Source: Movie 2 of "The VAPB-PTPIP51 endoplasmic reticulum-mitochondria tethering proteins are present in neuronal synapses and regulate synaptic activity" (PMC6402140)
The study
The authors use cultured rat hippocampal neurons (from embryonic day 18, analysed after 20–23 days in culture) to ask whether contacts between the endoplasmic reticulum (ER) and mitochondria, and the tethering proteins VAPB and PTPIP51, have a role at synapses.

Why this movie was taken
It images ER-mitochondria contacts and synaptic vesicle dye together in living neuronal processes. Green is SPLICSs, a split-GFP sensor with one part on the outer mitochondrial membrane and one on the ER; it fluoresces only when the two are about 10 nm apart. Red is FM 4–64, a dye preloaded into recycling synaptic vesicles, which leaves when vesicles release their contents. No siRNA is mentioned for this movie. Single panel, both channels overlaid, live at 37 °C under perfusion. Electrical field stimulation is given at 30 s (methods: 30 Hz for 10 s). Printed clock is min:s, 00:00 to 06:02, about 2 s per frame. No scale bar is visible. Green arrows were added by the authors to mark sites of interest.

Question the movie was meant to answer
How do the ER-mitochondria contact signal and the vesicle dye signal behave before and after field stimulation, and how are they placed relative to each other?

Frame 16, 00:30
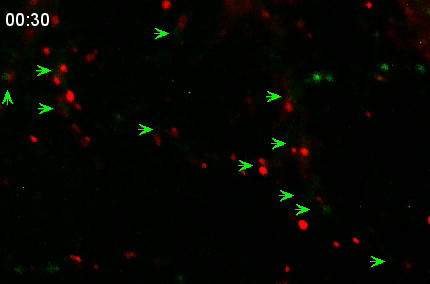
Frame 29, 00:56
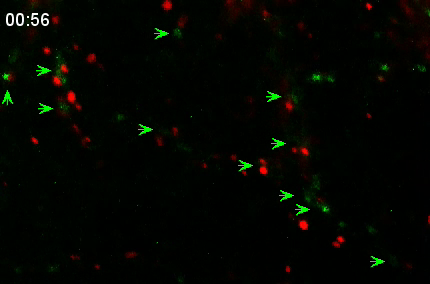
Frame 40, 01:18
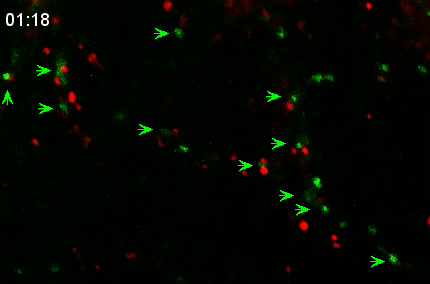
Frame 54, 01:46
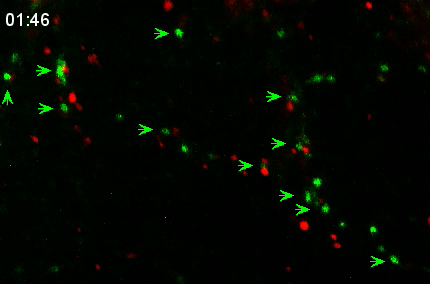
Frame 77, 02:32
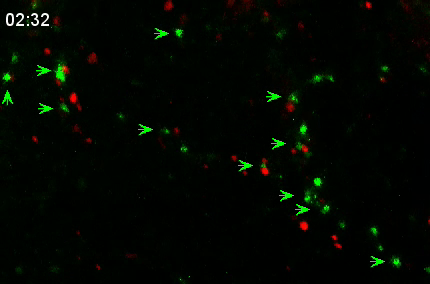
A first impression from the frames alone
ER-mitochondria contacts repeatedly pass from diffuse haze to compact patch, each site on its own schedule. Seen: SPLICSs haze beside the paired lower arrows becomes compact by about frame 37, the upper of those sites by frame 42, the left-hand boutons by frames 47-54, and the far-left haze only by about frame 90. Dye-filled spots beside these sites stay sharp while the haze condenses. Inference: a uniform plane shift should sharpen everything at one depth together, so scattered local clustering of contacts, or organelles at different depths moving within the neurite, fits better. Each transition follows the train by tens of seconds to minutes, much slower than bouton calcium normally lasts. That would suit organelle recruitment or slow tether assembly.

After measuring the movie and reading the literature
Contact sensor spots light up one by one
In one stimulated-neuron movie, spots reporting contact between two cell organelles brighten at widely different times, about a third of them in a clear jump of seconds, while only a few also shrink from haze to a compact dot; the cause is untested.

Said first: no organelle marker, z-series, calcium signal or control movie exists here, so what causes the brightening cannot be tested.

The first reader saw contact-sensor signal pass from haze to compact patch, each site on its own schedule. The schedule is real. The named sites reach half their rise between 56 and 174 s, and 36 of 58 sites rise strongly, over about 63-318 s, in no spatial order. The change of shape is real at a minority: 6 of 14 tested sites, two of them marginal, were truly broader before; six looked hazy only because they were dim, and two are mixed. The large left bouton site grows rather than condenses.

The main correction is that light is added, not merely gathered. At 10 of 10 steps tested the gain is still there when the measuring disc reaches 20 pixels. Twenty of 58 sites jump upward within seconds and two jump downward; one spot triples in about 8 s. Movie 1 gives 41 against 6 of 177 sites. Looser thresholds admit more downward steps, so the one-way character is a strong bias rather than a rule. Red also rose at several steps, but on the green spot itself, at roughly 5-10% of the green change in most, as channel spill would give; neighbouring dye did not brighten except at one site. One Movie 1 site does lose light around its brightening core, as true gathering would.

The paper reports the mean rise and reads it as new contacts, averaged over seven synapses. Steps, stagger and shape are not described in the passages read. Its calcium trace is almost back to baseline within a minute of the train, so late rises probably outlast calcium. But the reporter is a split GFP whose colour takes hours to form in vitro, or minutes if already matured. Jumps of seconds sit badly with fresh assembly, including the reader's slow tether assembly. Pre-matured halves re-pairing, brighter existing reporter, or organelles rounding or shifting in depth remain. The widefield optics and the bias to gains weaken depth movement, but clipping of the exported movie limits that test. ER in such neurons can break up within minutes of glutamate, so reshaping is plausible and unshown.

Two facts loosen the link to stimulation: some bright sites rose before 30 s, and Fig. 2d marks the train at 60-70 s. I rate this a real, partly described behaviour of unsettled cause.

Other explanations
1. Individual organelles moving in depth or rounding up in the neurite (about 25%). For: fast steps, narrowing, bead formation in one Movie 1 process. Against: losses should be as common as gains; the microscope is described as lamp-lit widefield, where defocused light is spread rather than lost, and blurring the 'after' image to match the peak predicts flanks of 22 and 17 grey levels where 6 and 6 are seen. Black-level clipping could hide such flanks, so this rival is weakened, not excluded.
2. In-plane gathering of a fixed pool (about 10%). For: (370,92) in Movie 1 fits it. Against: 10 of 10 main-movie steps add light.
3. Stage or focus shift (about 10%). For: early rise of some sites before 30 s, bunched steps, rising red contrast. Against: asynchrony, flat bright neighbours, nearly all dye pixels not rising, Perfect Focus unit.
4. Low signal or compression only (about 5% as the whole story). It accounts for the haze at 6 of 14 tested sites.

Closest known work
Nearest: PMC6402140 (source, opened): same preparation, sensor and mean rise; left as new are single-site steps, stagger, and narrowing at some sites.
PMC2668765 (opened in passages): glutamate or NMDA breaks neuronal ER into stationary vesicles within 1-10 min, mostly whole-neuron at once, sometimes a wave. Same cell type and time scale; differs in drug, ER marker, no contact sensor, not site by site.
PMC4368532 (opened in passages): NMDA makes mitochondria shorter and wider at about 10 min; slower, stronger insult.
PMC5988678 and PMC7663704 (opened in passages): sensor design and limits; no fast stimulated steps in the passages read.
PMC6342966 and PMC5871787 (opened in passages): split-GFP kinetics, mechanism only.
Seen as search results only, not opened: PMC7699637, PMC5906596, PMC12713337.

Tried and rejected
Repeated frames, drift and stage jumps: none large enough; biggest red jump 0.36 px, outside the step times. Spatial wave: none. Gathering at constant light: rejected at 10 of 10 main-movie steps, not at one Movie 1 site. Low-signal blur as whole cause: rejected at 6 of 14 sites (2 marginally), accepted at 6, mixed at 2. First step count (17:3) used sites chosen from frames 40-130, which favours gains; repeated with time-even choice, four thresholds and drift-corrected Movie 1. At the loosest threshold downward steps do appear (12 of 58; 24 of 177), so 'one-way' is a bias, not a rule.

